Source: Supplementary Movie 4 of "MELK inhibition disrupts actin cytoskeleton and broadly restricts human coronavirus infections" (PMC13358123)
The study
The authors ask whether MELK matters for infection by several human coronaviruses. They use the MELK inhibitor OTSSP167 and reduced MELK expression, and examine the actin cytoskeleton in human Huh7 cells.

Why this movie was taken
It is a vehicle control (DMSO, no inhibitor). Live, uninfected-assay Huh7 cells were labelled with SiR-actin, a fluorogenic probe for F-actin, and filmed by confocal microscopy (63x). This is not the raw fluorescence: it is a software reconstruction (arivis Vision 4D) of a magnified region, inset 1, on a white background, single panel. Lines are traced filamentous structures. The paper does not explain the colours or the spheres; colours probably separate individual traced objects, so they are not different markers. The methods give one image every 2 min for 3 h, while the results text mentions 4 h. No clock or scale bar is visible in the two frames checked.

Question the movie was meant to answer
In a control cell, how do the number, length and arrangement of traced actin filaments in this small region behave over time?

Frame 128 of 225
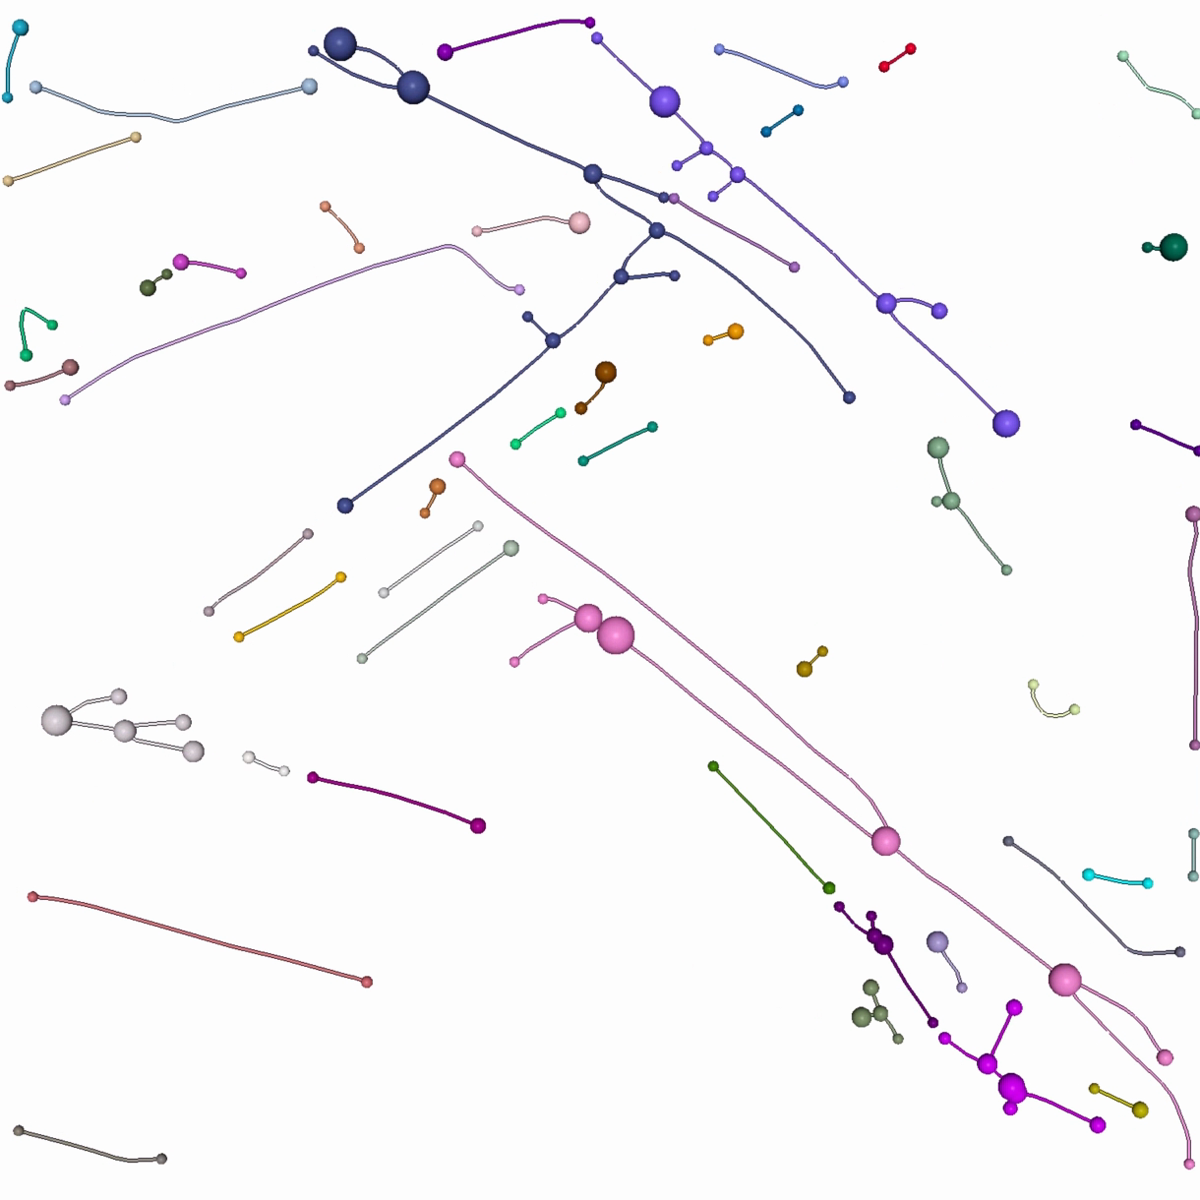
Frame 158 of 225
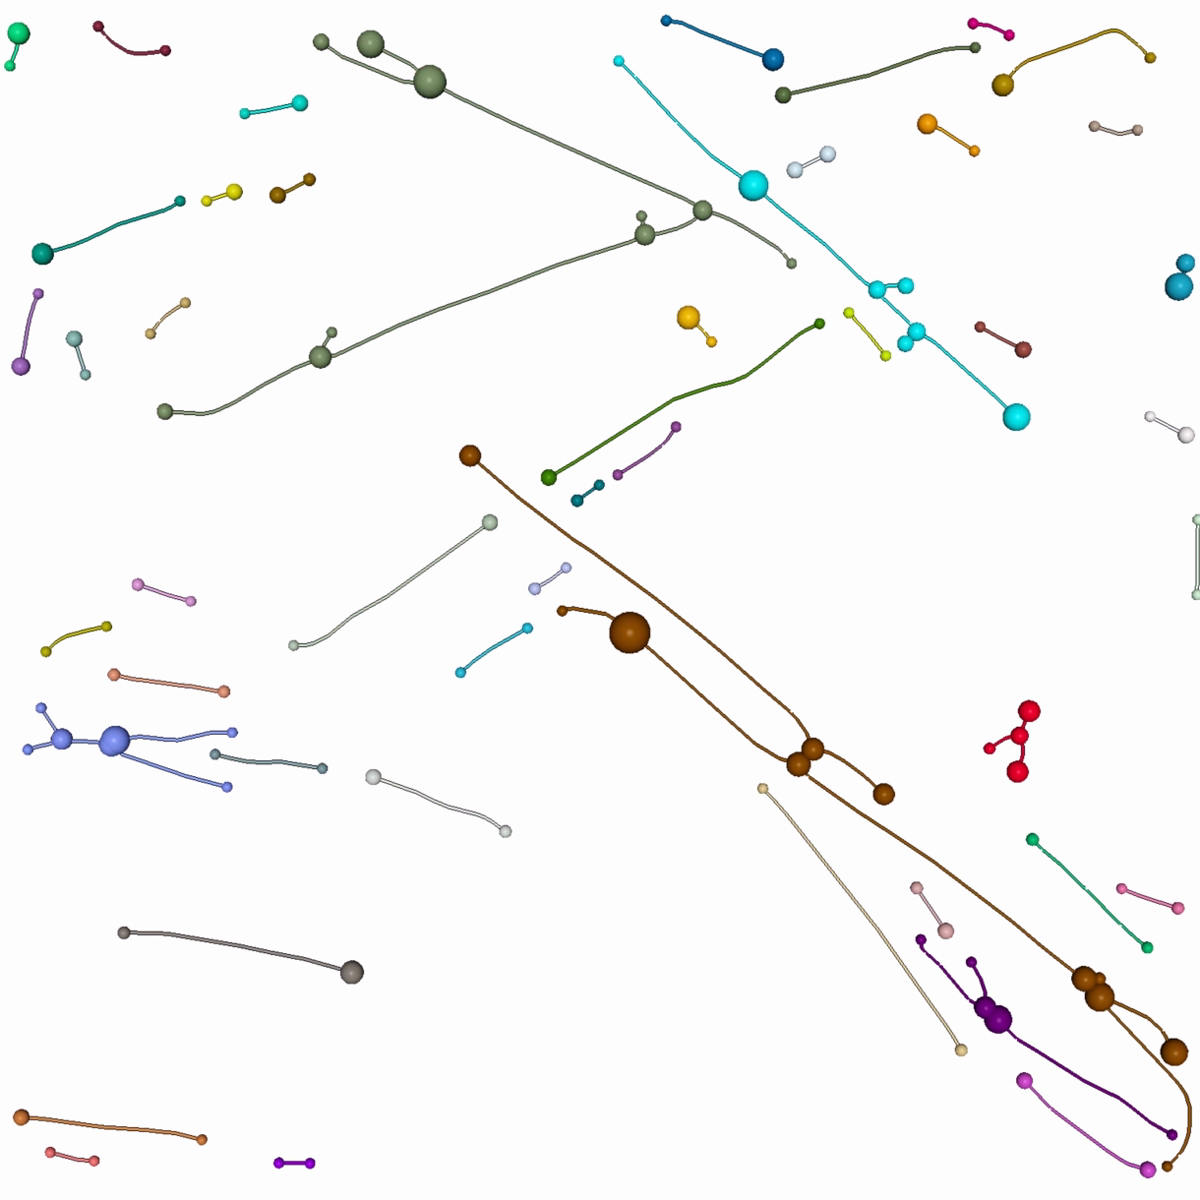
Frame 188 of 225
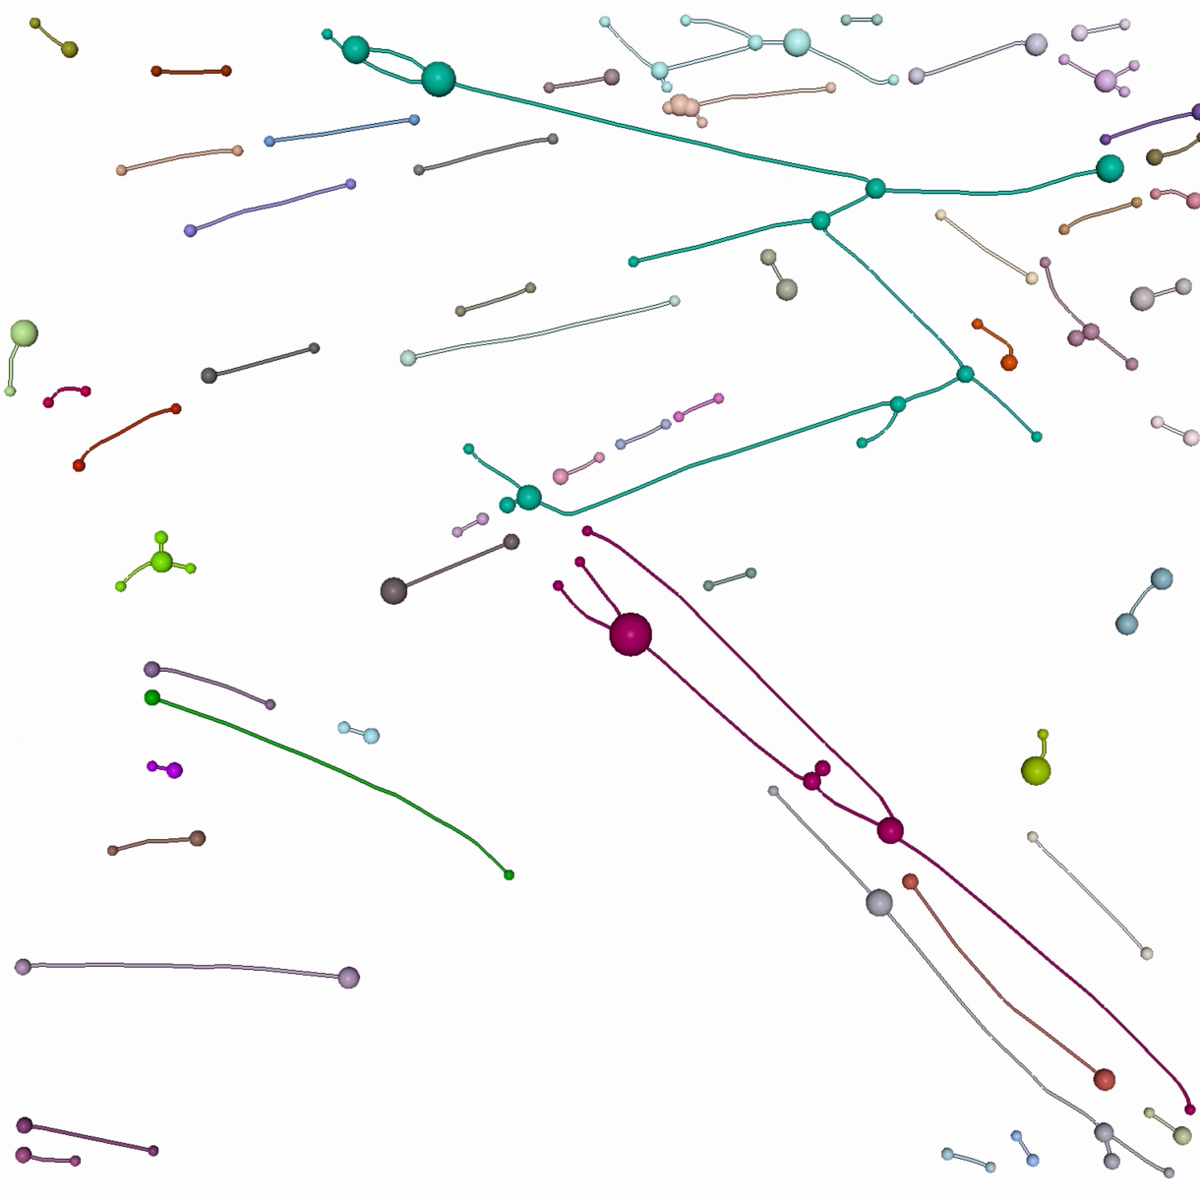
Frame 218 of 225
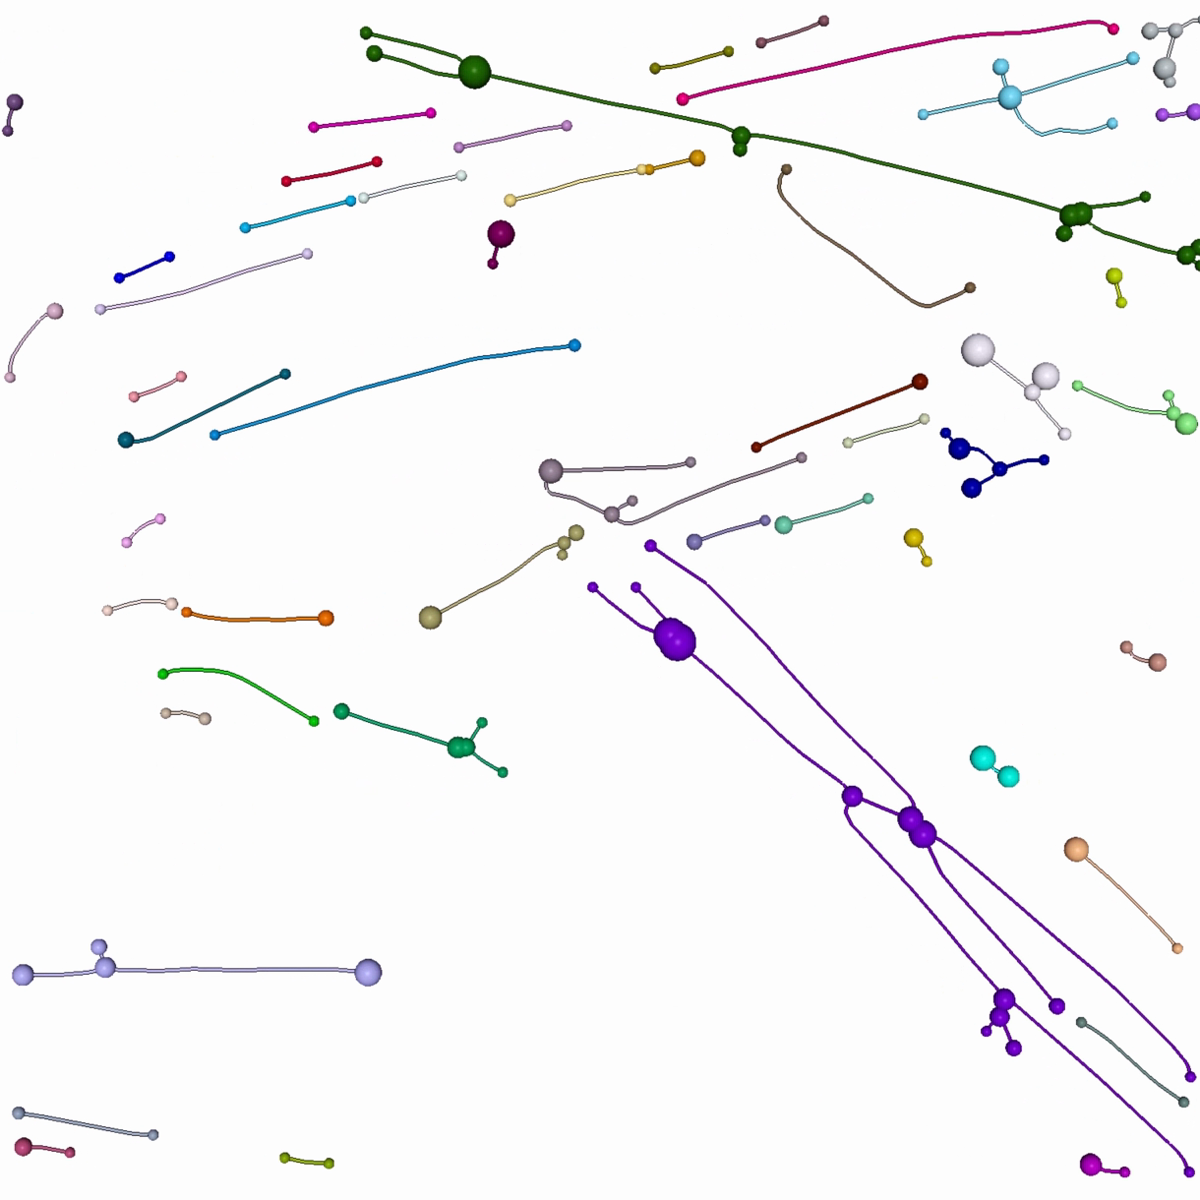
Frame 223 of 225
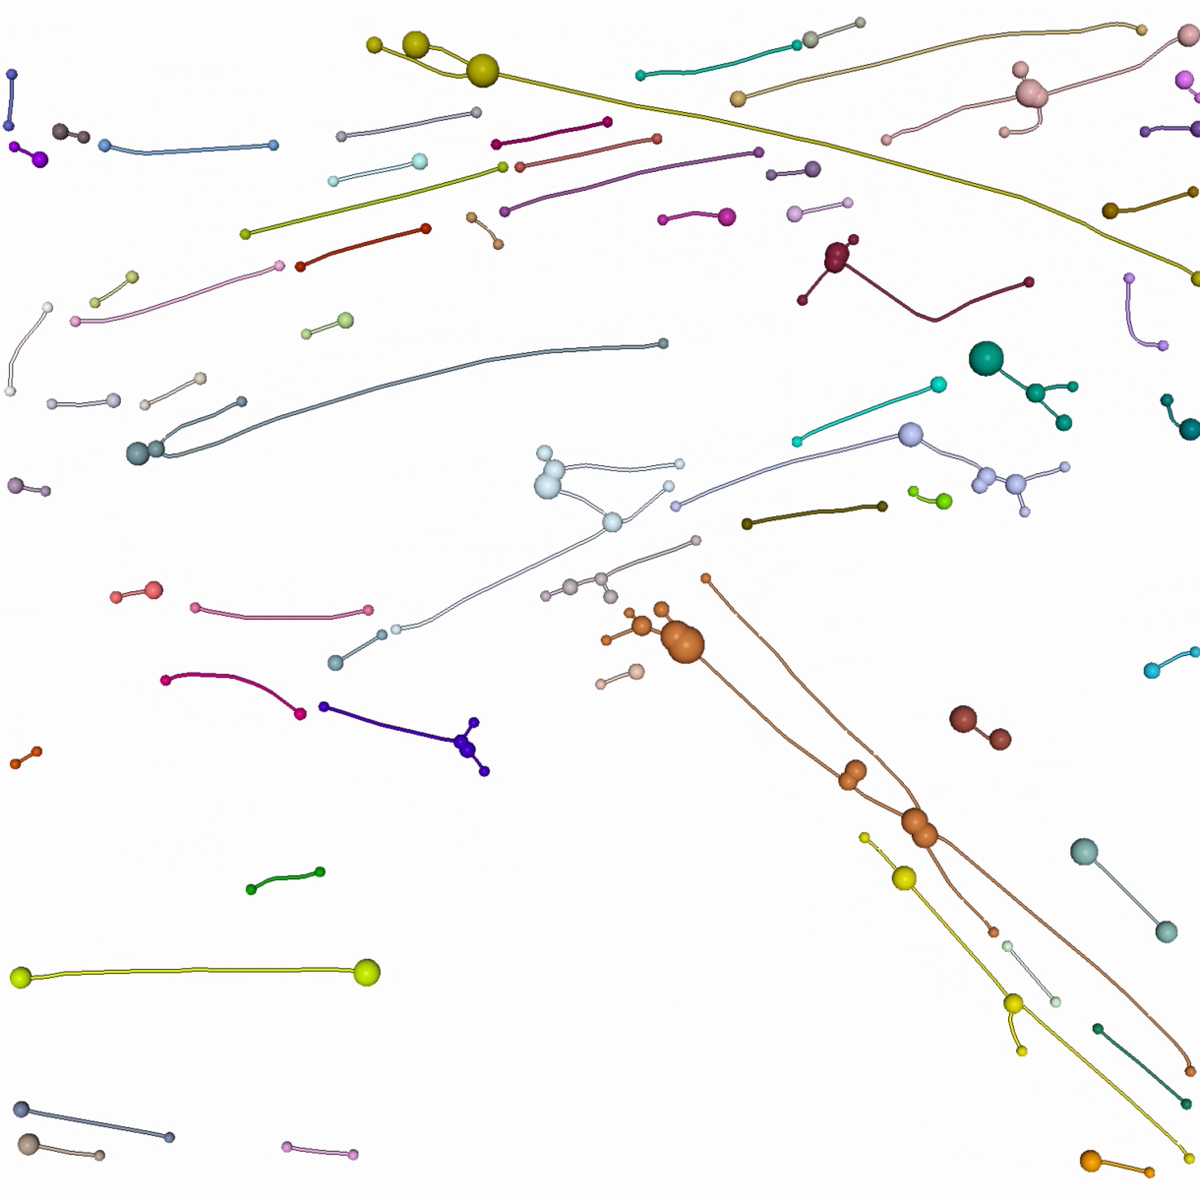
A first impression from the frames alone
A bundle junction travels steadily flankward for over an hour, beyond what rotation or outer-end motion explains. In the sampled frames this branch point moves flankward along the upper bundle by roughly 11 µm in about 70 min. This is my reading from the contact sheets, using the 28 µm field width. The bundle's outer end moves only about 1 to 1.5 µm, and sample drift is negligible by then. Between frames 188 and 218 the bundle holds its angle within about 2°, yet the junction still moves several micrometres. Rotation of two crossing fibres therefore does not easily account for the whole movement. Candidate processes are crosslinker-driven zipping of neighbouring bundles, myosin-driven sliding of one bundle along another, or transport of a crossing fibre by actin flow. The slow, mostly one-way motion differs from the abrupt joins and breaks elsewhere, which are mostly trace gaps. Note 7 recorded an earlier upper fork slipping back, and note 19 a pause, so the motion is not perfectly continuous. Node identity across network changes is also uncertain.

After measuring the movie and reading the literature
Actin crossing point drifts inward with arc flow
In one untreated liver-derived cell, a point where two actin cables cross moves about 10 micrometres toward the cell interior in just over an hour, probably because curved actin cables flow inward along a cable anchored at the cell edge, as is already known from other cells.

The mechanism cannot be tested here: there are no bleach marks, no adhesion, crosslinker or myosin labels and no z data. What can be tested is whether the travelling branch point is real, and on one bundle in one cell it partly is.

Supplementary Movie 3 is the raw SiR-actin of the same region; it registers onto the time-stamped field with r=0.97, and the traced lines lie on real fibres. Between about 100 and 175 min a crossing on the upper bundle moves toward the cell interior. Two raw tracks joined together give about 10.4 um in about 73 min, close to the first reader's 11 um. The outer tip moves 1.8 um and a neighbour-cell fibre 0.4 um. Late on, the bundle's angle changes by 1.3 degrees while the node moves about 4 um. Rotation does contribute between 131 and 151 min.

It is not a single junction. Three fibres cross in succession, the left arm departs near 150 min, and the tracer switches nodes.

The likely biology is a familiar conveyor: curved arcs flowing inward along a radial fibre anchored at the edge. A spindle on a second bundle moves the same way at 0.12 um/min, a spot at 0.18 and a later crossing at 0.161. An unselected count agrees on direction: of 49 features in the flow region 38 move, and 31 of those go inward. The tracker recovers an imposed shift and reads zero on a static stack.

The same count weakens the claim on speed. The median is only 0.04 um/min inward, against 0.02 in the neighbour-cell region and lower bundle, which share the rightward bias. The node is thus faster than most texture around it. Aperture effects and fixed tips may explain that, but zipping or fusion keeps about 18% and arc flow falls to about 70%.

In the other DMSO inset, two fork tracks move inward at 0.140-0.164 um/min, with some poor match scores. Both insets come from one field. I do not claim that the behaviour is absent under OTSSP167: its network collapses by eye, but tracked features there are also directional.

Published work in U2OS cells describes arcs flowing along elongating dorsal fibres and fusing at their connection points, with elongation near 0.25 um/min. The source paper's Fig. 4 and Supplementary Fig. 7 give total length, intensity and fixed images, not this motion. The finding is real in part, ordinary and already known in kind.

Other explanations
1. Zipping or fusion of neighbouring bundles as main cause: about 0.18. For: bundles run together at B24-B28; node faster than median local texture. Against: spindle and spot away from the junction move at comparable speed. Arc fusion at connection points is itself published.
2. Active sliding of one intact bundle along another beyond local flow: about 0.05. Untested without bleach marks.
3. Tracer or identity artefact as the whole cause: about 0.05; partly true, since three fibres are involved. Against: the crossing moves stepwise in raw.
4. Drift or rotation alone: about 0.02. Against: tip and neighbour controls, near-constant angle at B31-36.
Separate and open: the fibres may cross at different heights without contact. That would not conflict with flow, but 'junction' would be the wrong word.

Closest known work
PMC4714978 (Tojkander 2015, eLife; opened by keyword): in U2OS, arcs attach to elongating dorsal stress fibres, flow along them to the cell centre and fuse, often starting at dorsal fibre-arc connection points; elongation about 0.25 um/min. Same: geometry, direction, order of speed. Differs: Huh7, SiR-actin, no molecular markers, slower (0.12-0.18 um/min for hand-picked features). Left as new: only the cell type, n=1 bundle. Hotulainen & Lappalainen 2006 is cited there and was not found by search. PMC7109629 and PMC3718327 seen as abstracts only. No matching Huh7 report in one search.

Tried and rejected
Line-intersection after B29: left arm fades and values jump, not used. First spindle track lost at B28 (score 0.62), replaced by two shorter tracks. X track after B30 slid onto a lower crossing, dropped. Trace-node extraction gave several nodes per frame. OTSSP167 as a negative control: withdrawn, because moving tracks there are also directional.

